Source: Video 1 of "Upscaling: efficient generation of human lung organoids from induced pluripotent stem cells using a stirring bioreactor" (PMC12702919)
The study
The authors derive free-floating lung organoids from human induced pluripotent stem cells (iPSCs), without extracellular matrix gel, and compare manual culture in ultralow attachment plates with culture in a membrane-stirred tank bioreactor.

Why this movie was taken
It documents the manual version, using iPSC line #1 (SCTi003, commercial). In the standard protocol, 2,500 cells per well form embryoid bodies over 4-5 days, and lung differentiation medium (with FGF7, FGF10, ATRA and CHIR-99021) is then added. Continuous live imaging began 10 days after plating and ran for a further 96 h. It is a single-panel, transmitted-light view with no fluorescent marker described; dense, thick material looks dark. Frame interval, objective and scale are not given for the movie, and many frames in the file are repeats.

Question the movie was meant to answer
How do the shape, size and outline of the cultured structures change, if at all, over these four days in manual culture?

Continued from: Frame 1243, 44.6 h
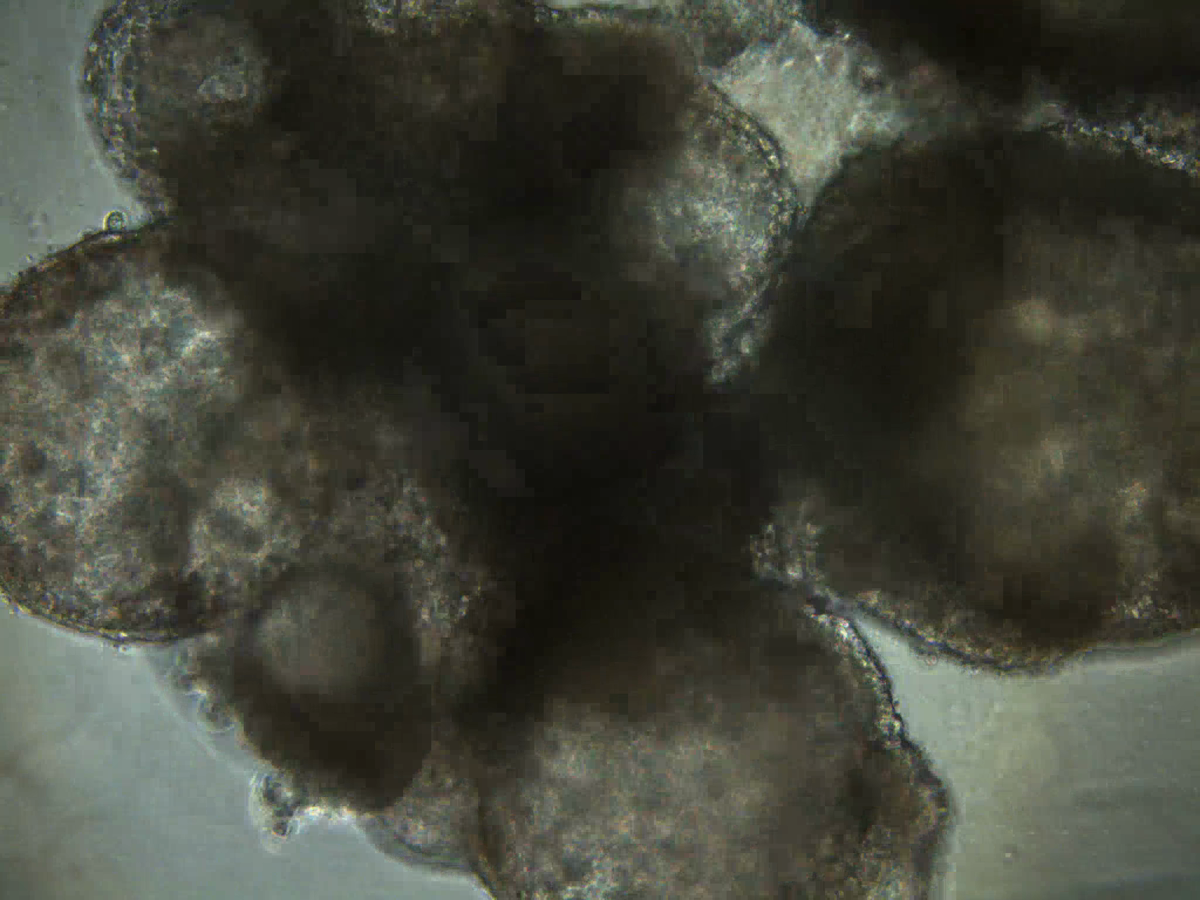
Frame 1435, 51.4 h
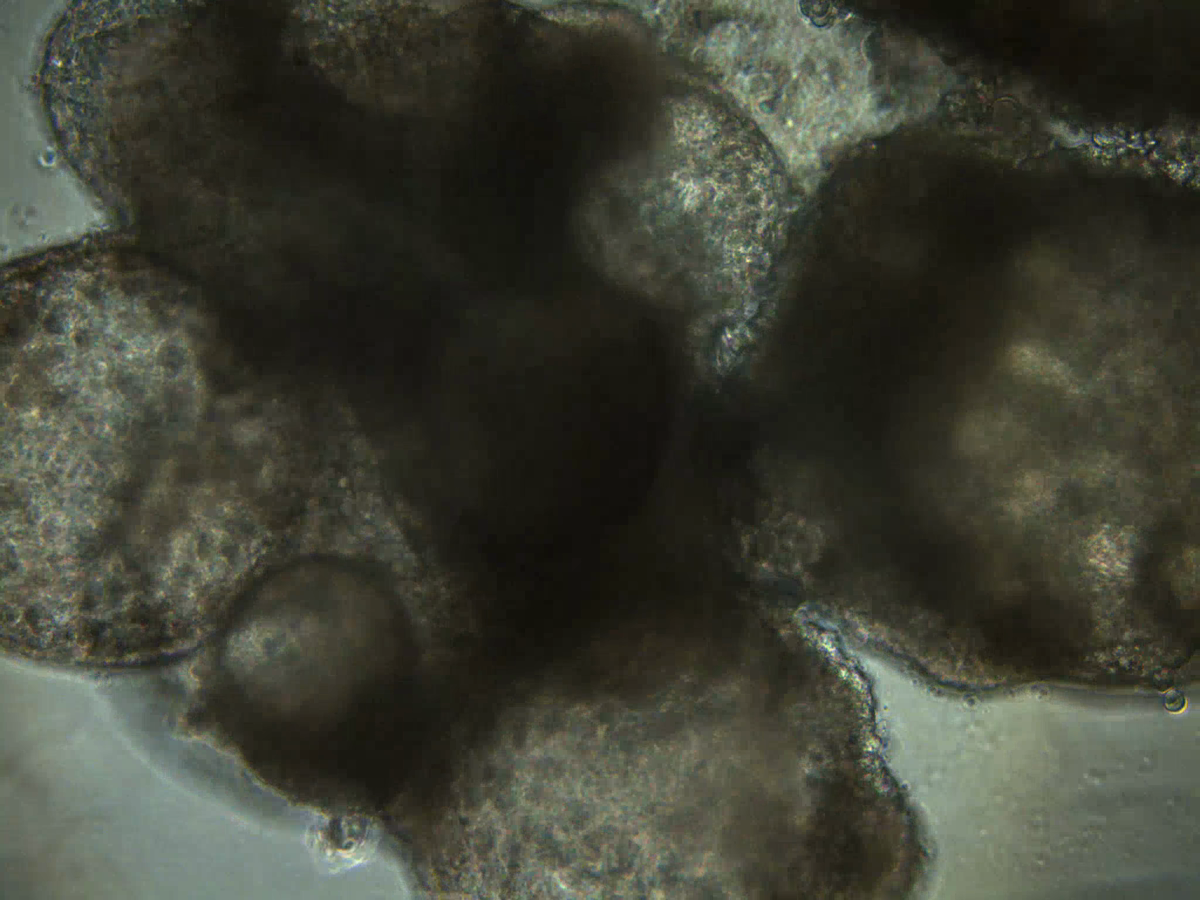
The main organoid slowly swells again in some of its thinner compartments after the abrupt shift. The compartment facing the neighbour keeps its outer wall against it while the rest of the mass drifts away, and its pale interior spreads inward behind a rounded border. This fits gradual refilling after the earlier collapse, perhaps by renewed fluid secretion across a resealed epithelium, although slow rolling could also expose more of it. In the core a rounded lobe regains a smooth border, but it stays dark, so thick or overlapping tissue is as likely there as fluid.

Beside the dense lobe, the translucent layer returns steadily as a broad, smooth-edged film, and most blebs along the lobe flatten or disappear, though a knob persists at its tip. A thin-walled, fluid-filled blister could look like this, but its earlier sudden loss with the tilt keeps rolling plausible. The lobe's pale zone becomes a clearer dome with a smooth, arched rim, strengthening the case for an enclosed lumen.

The ring in the large dome dissolves into mottling by about 48 h, so it was probably a fold or focal effect rather than a stable cavity. The neighbour's interior lightens in patches, while its contact boundary persists.

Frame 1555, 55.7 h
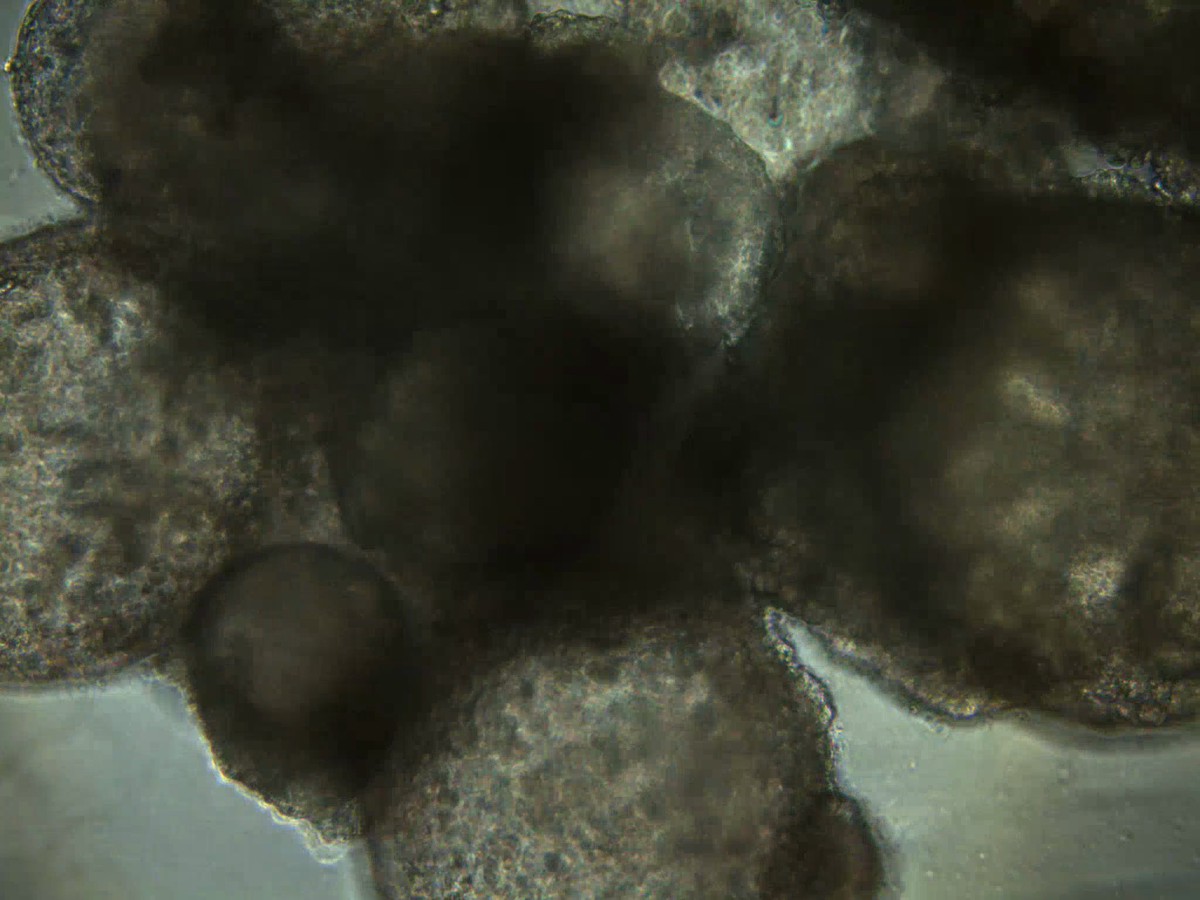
Several compartments of the main organoid keep swelling, probably as fluid fills enclosed spaces, though growth could contribute. The dense lobe's arched dome enlarges gradually into a nearly full circle with a more uniform interior, strengthening the cyst interpretation. The core lobe widens by roughly a quarter and spreads toward the large dome, but its centre darkens, so thickening or overlap may matter more there than fluid. The extension's pale region gains a rounder inner border, and a small dark lobe stands out on its flank by 55.0 h, through bulging or exposure.

At about 54.8 h the main organoid shifts again within minutes: the dome swings toward the dense lobe, and the dense lobe and extension move the same way by smaller amounts. In that step the translucent layer beside the dense lobe disappears for a second time, again leaving blebs at its edge, and the compartment facing the neighbour becomes blurred and pale inside. The neighbour hardly moves, so this is probably a roll of the main organoid alone. A thin-walled blister that fills slowly and empties quickly, letting the mass settle, would also fit.

The neighbour's lower edge advances and a paler, rounded area emerges near its upper contact, but its boundary still shows no clear fusion.

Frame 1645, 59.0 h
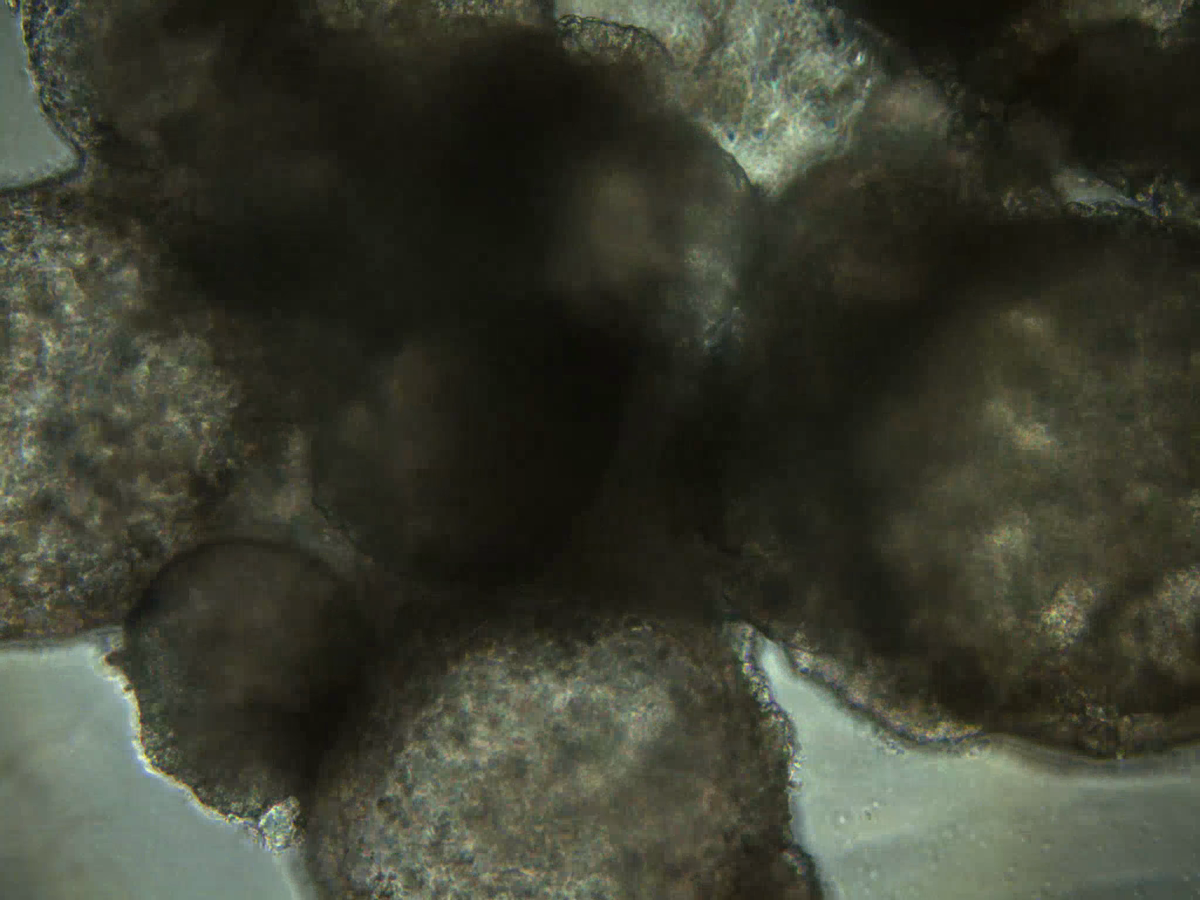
The main organoid turns slowly and nearly as a unit after about 57.9 h. The large dome rises, the dense lobe and extension swing sideways away from the neighbour, and blebs along the top edge move the opposite way. Together these are rotation rather than growth, probably passive, although uneven swelling or changing adhesion could also shift a floating mass. The turn deepens the notch between dome and upper shoulder and carries the extension's dark flank lobe almost out of view.

Earlier, between 56.8 and 57.4 h, the compartment facing the neighbour narrows and blurs while its wall stays pressed against it. Partial deflation, compression or overlap could do this. A pale, rounded region appears inside the neighbour at the same time, favouring a small roll of that organoid.

The dense lobe keeps its arched rim but darkens during the turn, so overlap probably adds thickness. Its translucent film has not returned, and a granular cluster of cells protrudes at its free tip, perhaps loosening. The contact boundary still shows no clear fusion.

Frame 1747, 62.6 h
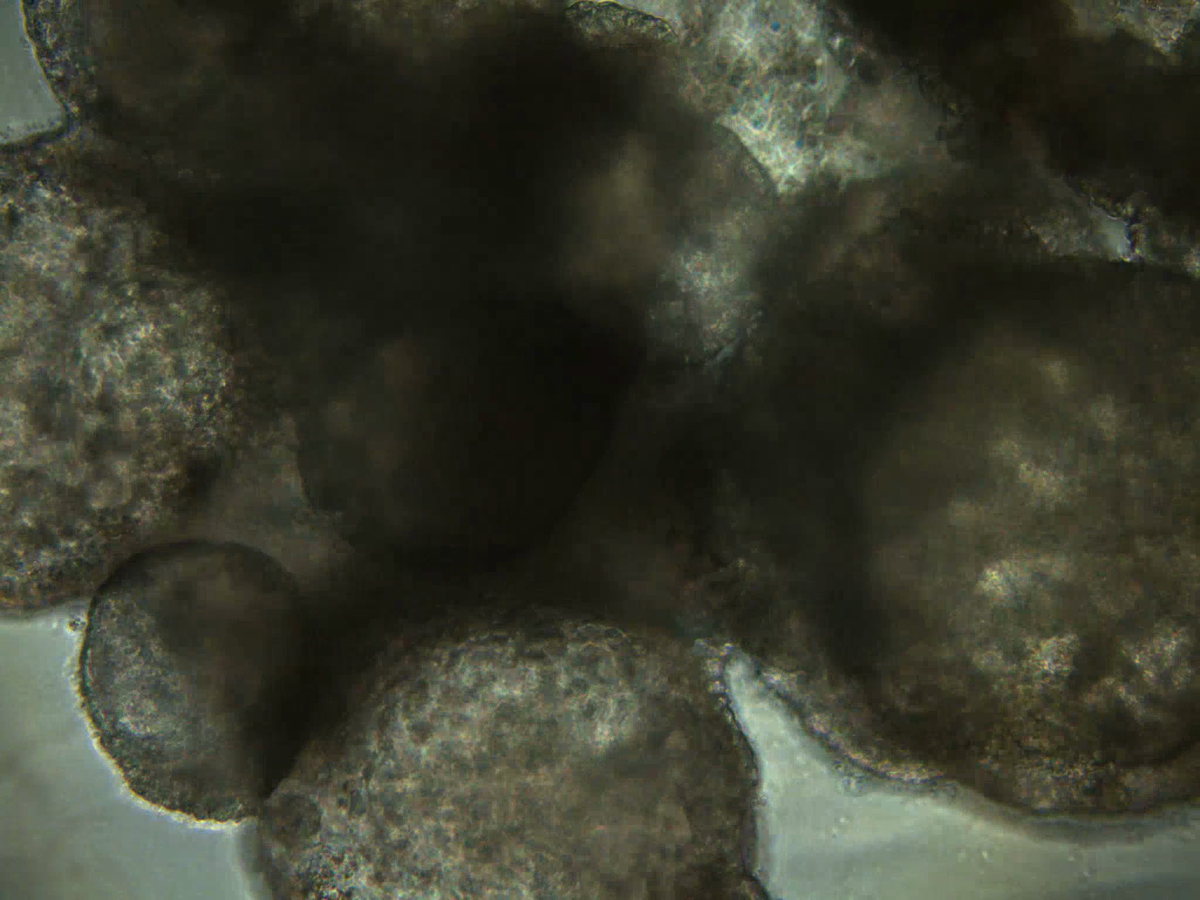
The main organoid keeps turning slowly in the direction set after 57.9 h, with no abrupt jump, and two of its compartments become more cyst-like. The dense lobe slides outward from behind the extension. Its exposed half turns pale and granular beneath a smooth, rounded rim, which supports overlap as the cause of its earlier darkening; fluid filling could add to the effect.

The granular cluster at the lobe's tip shrinks by about 60.8 h, when a few particles lie nearby, and is gone by 62.0 h. Its cells may have detached, although rotation could have hidden them.

The compartment facing the neighbour advances its wall toward that organoid while most of the mass shifts away, and its granular interior broadens. These opposite movements favour partial refilling, though uneven rolling or a focal change could contribute. The neighbour's lower edge descends, but its upper edge and inner pale patches move the same way, so most of this is drift rather than growth. Contact persists without clear fusion.

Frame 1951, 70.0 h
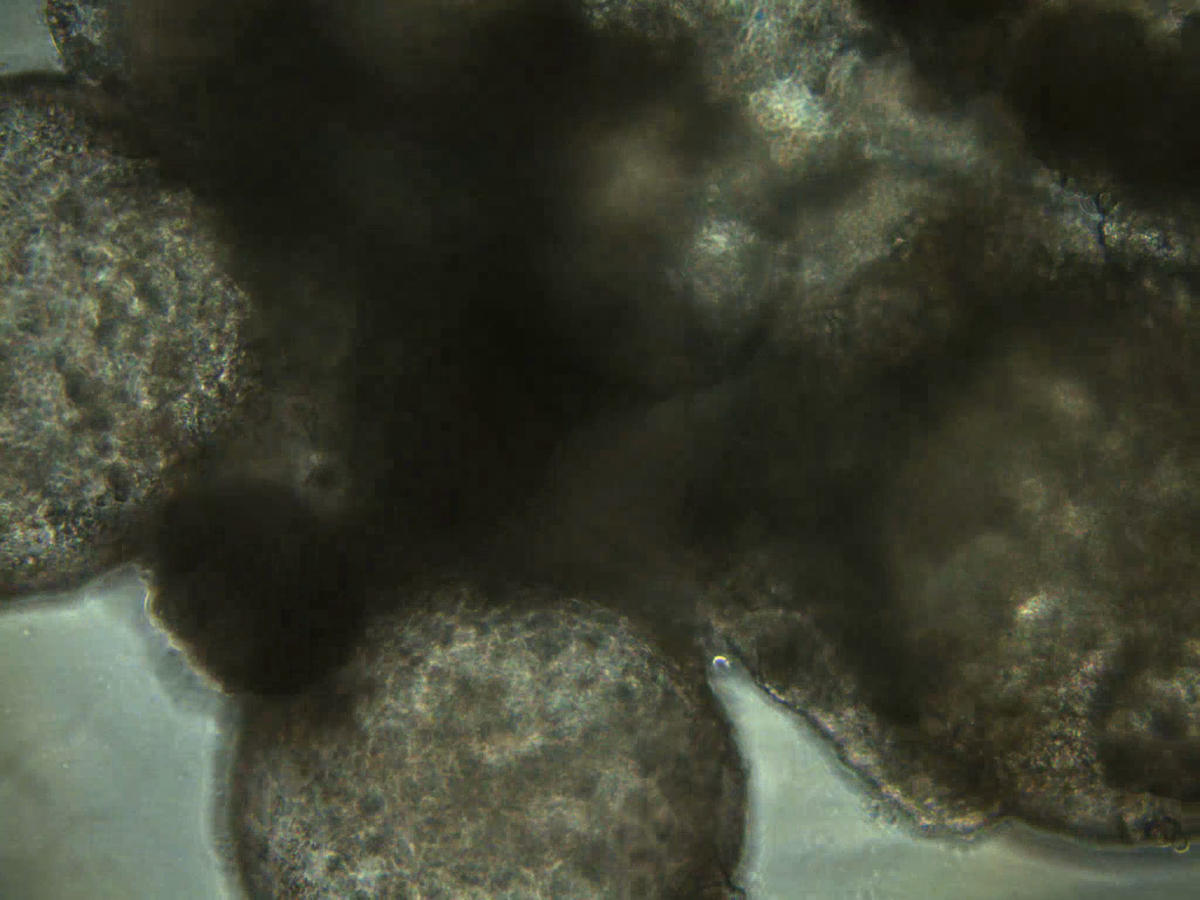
The dense lobe behaves like a fluid-filled cyst that swells slowly and then collapses. Until about 69.1 h its exposed half grows paler and more granular beneath a taut, rounded rim, while the dark region inside draws back. It then shrinks in steps: its free wall retreats sharply within minutes at about 69.2 h, and again up to 70.0 h, when its outline is roughly a fifth smaller across and almost uniformly dark, with a scalloped free edge. The dome, extension and neighbour barely move, so a roll of the whole mass cannot explain this. Loss of luminal fluid probably let the epithelium recoil into thicker, light-blocking tissue; pancreas organoids also inflate and then suddenly collapse (PMC7903752). No tear is visible, and local tucking behind other tissue could add to the darkening. A faint film now borders the shrunken lobe, either the translucent layer returning or tissue out of focus.

Earlier, at about 62.7 h, the extension, neighbour and facing compartment shift together within minutes while the dome stays put, probably a passive slip between contacting surfaces. Near the neighbour, a pale patch in the main organoid contracts to a small spot as a curved border appears beneath it, through deflation or overlap. The neighbour's lower edge shifts, and contact persists without clear fusion.

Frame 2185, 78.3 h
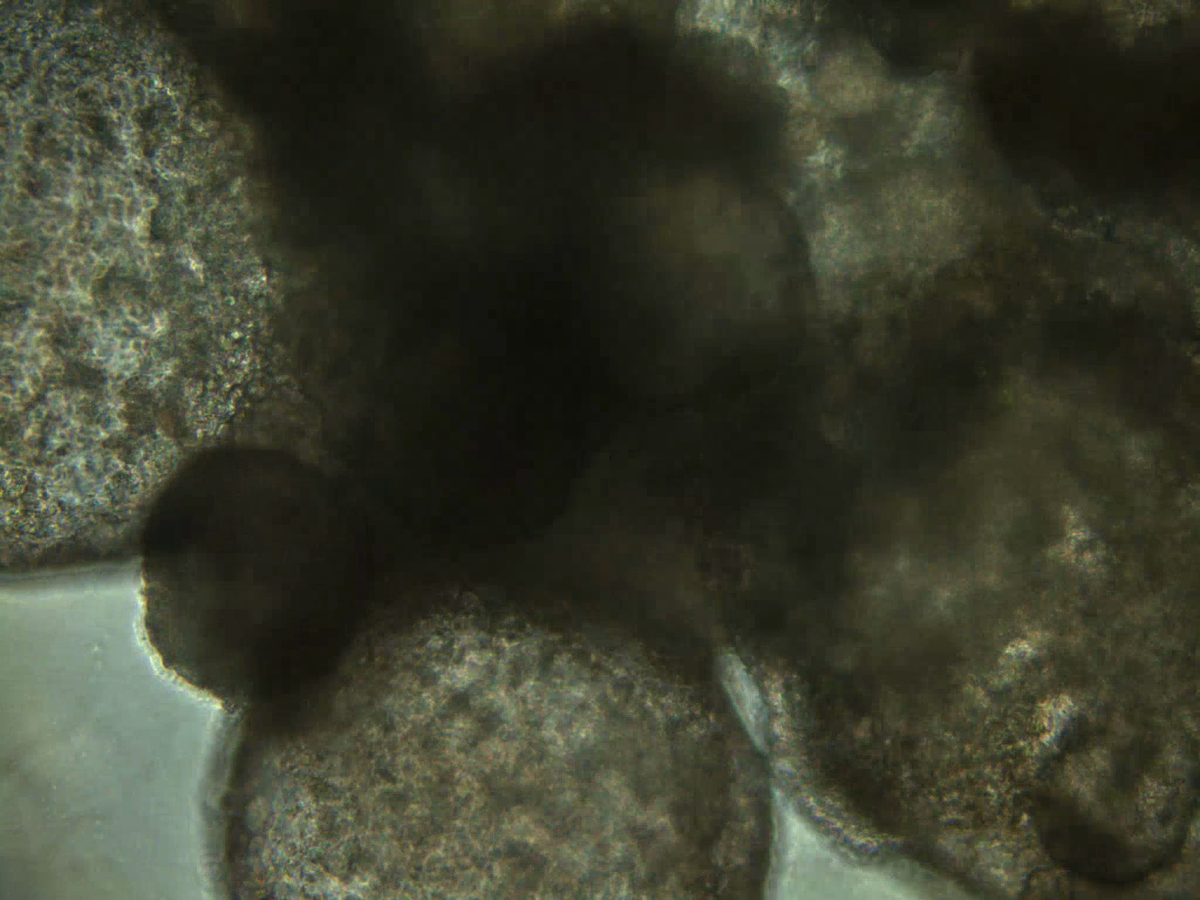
The collapsed dense lobe begins to recover while a rounded lobe in the middle of the main organoid expands toward the neighbour. The dense lobe stays dark, but it becomes rounder and, from about 74 h, grows by roughly a fifth in height; a slightly paler zone shows at its free edge by 76.6 h. Renewed fluid secretion behind a resealed wall would do this, though slipping out from behind other tissue could contribute. Its bordering film fades and is gone by 74.2 h, when a bleb stands at its edge.

The middle lobe's smooth, convex border appears within minutes at about 70.6 h, as the extension slides away and the small pale spot vanishes. That first step is probably a tilt, or collapse of the neighbouring pale compartment. Afterwards the lobe advances gradually until about 77 h over the translucent tissue beyond it. Its paler interior suggests a filling cyst, although growth or rolling could also bring it forward. The dome and extension enlarge modestly.

The neighbour drifts along the extension, then jumps sideways toward it between 78.0 and 78.2 h. Its edge meets the extension's flank, pinching off a slit of medium. This is new contact, with no visible fusion.

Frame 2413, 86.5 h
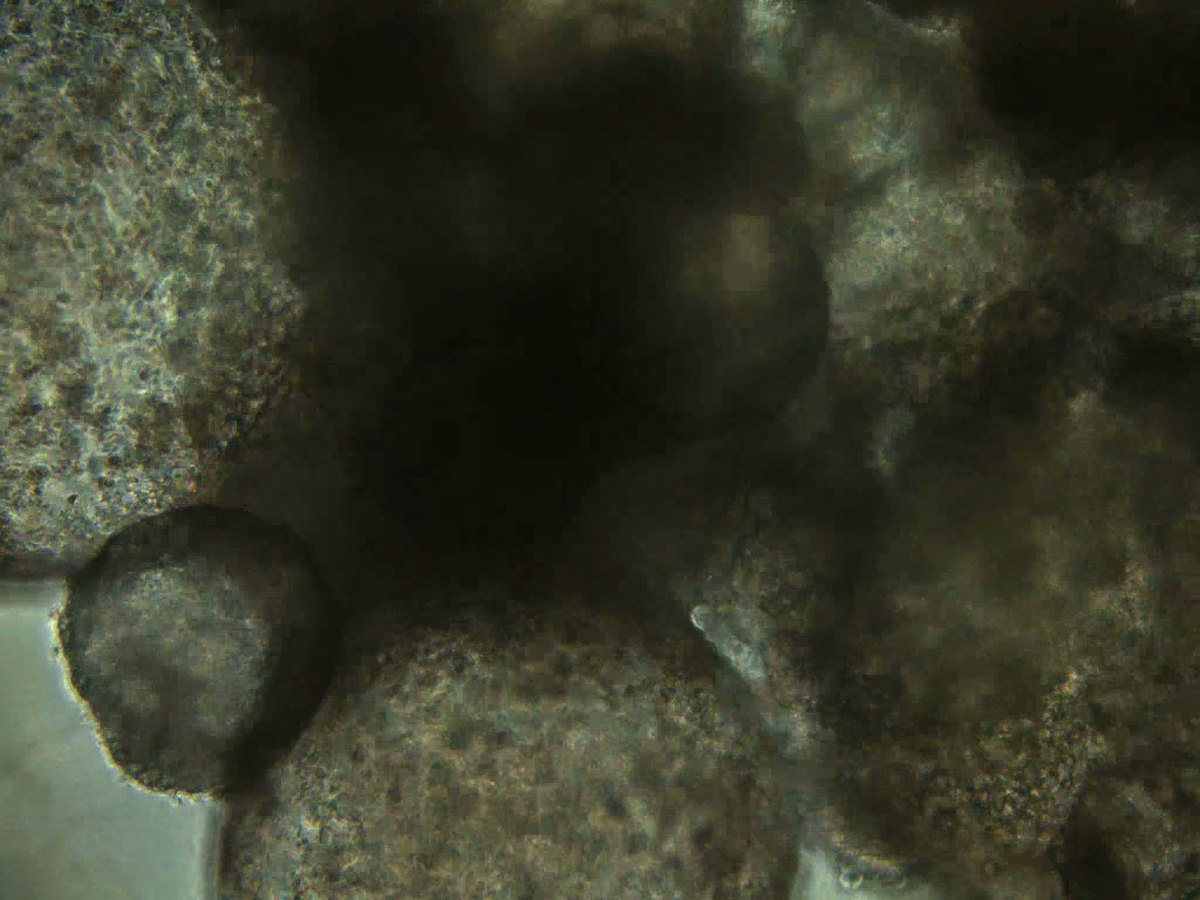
The dense lobe reinflates clearly, so its collapse at about 70 h was reversible. A pale patch near its free edge becomes distinct by 79.7 h, then spreads gradually across the interior until a granular centre sits inside a dark, rounded rim. The lobe also grows by a further tenth or so across. Probably its epithelium resealed and renewed ion and fluid secretion refilled the lumen; the dark rim would be the wall seen edge-on. The lobe also shifts outward past the large dome, so rolling may contribute to its exposure, but less easily to its wider outline. Slow filling, rapid collapse and refilling resemble the size oscillations of pancreas organoids, which collapse suddenly and then expand again (PMC7903752).

Between extension and neighbour, the pinched slit reopens by 80.7 h, so that contact was brief. Pale granular tissue emerges there from about 81 h and broadens, while the wedge of medium shrinks again by 86.5 h. The small ring inside the neighbour moves away and darkens, suggesting that it is rolling. Contact tightens again, still without clear fusion.

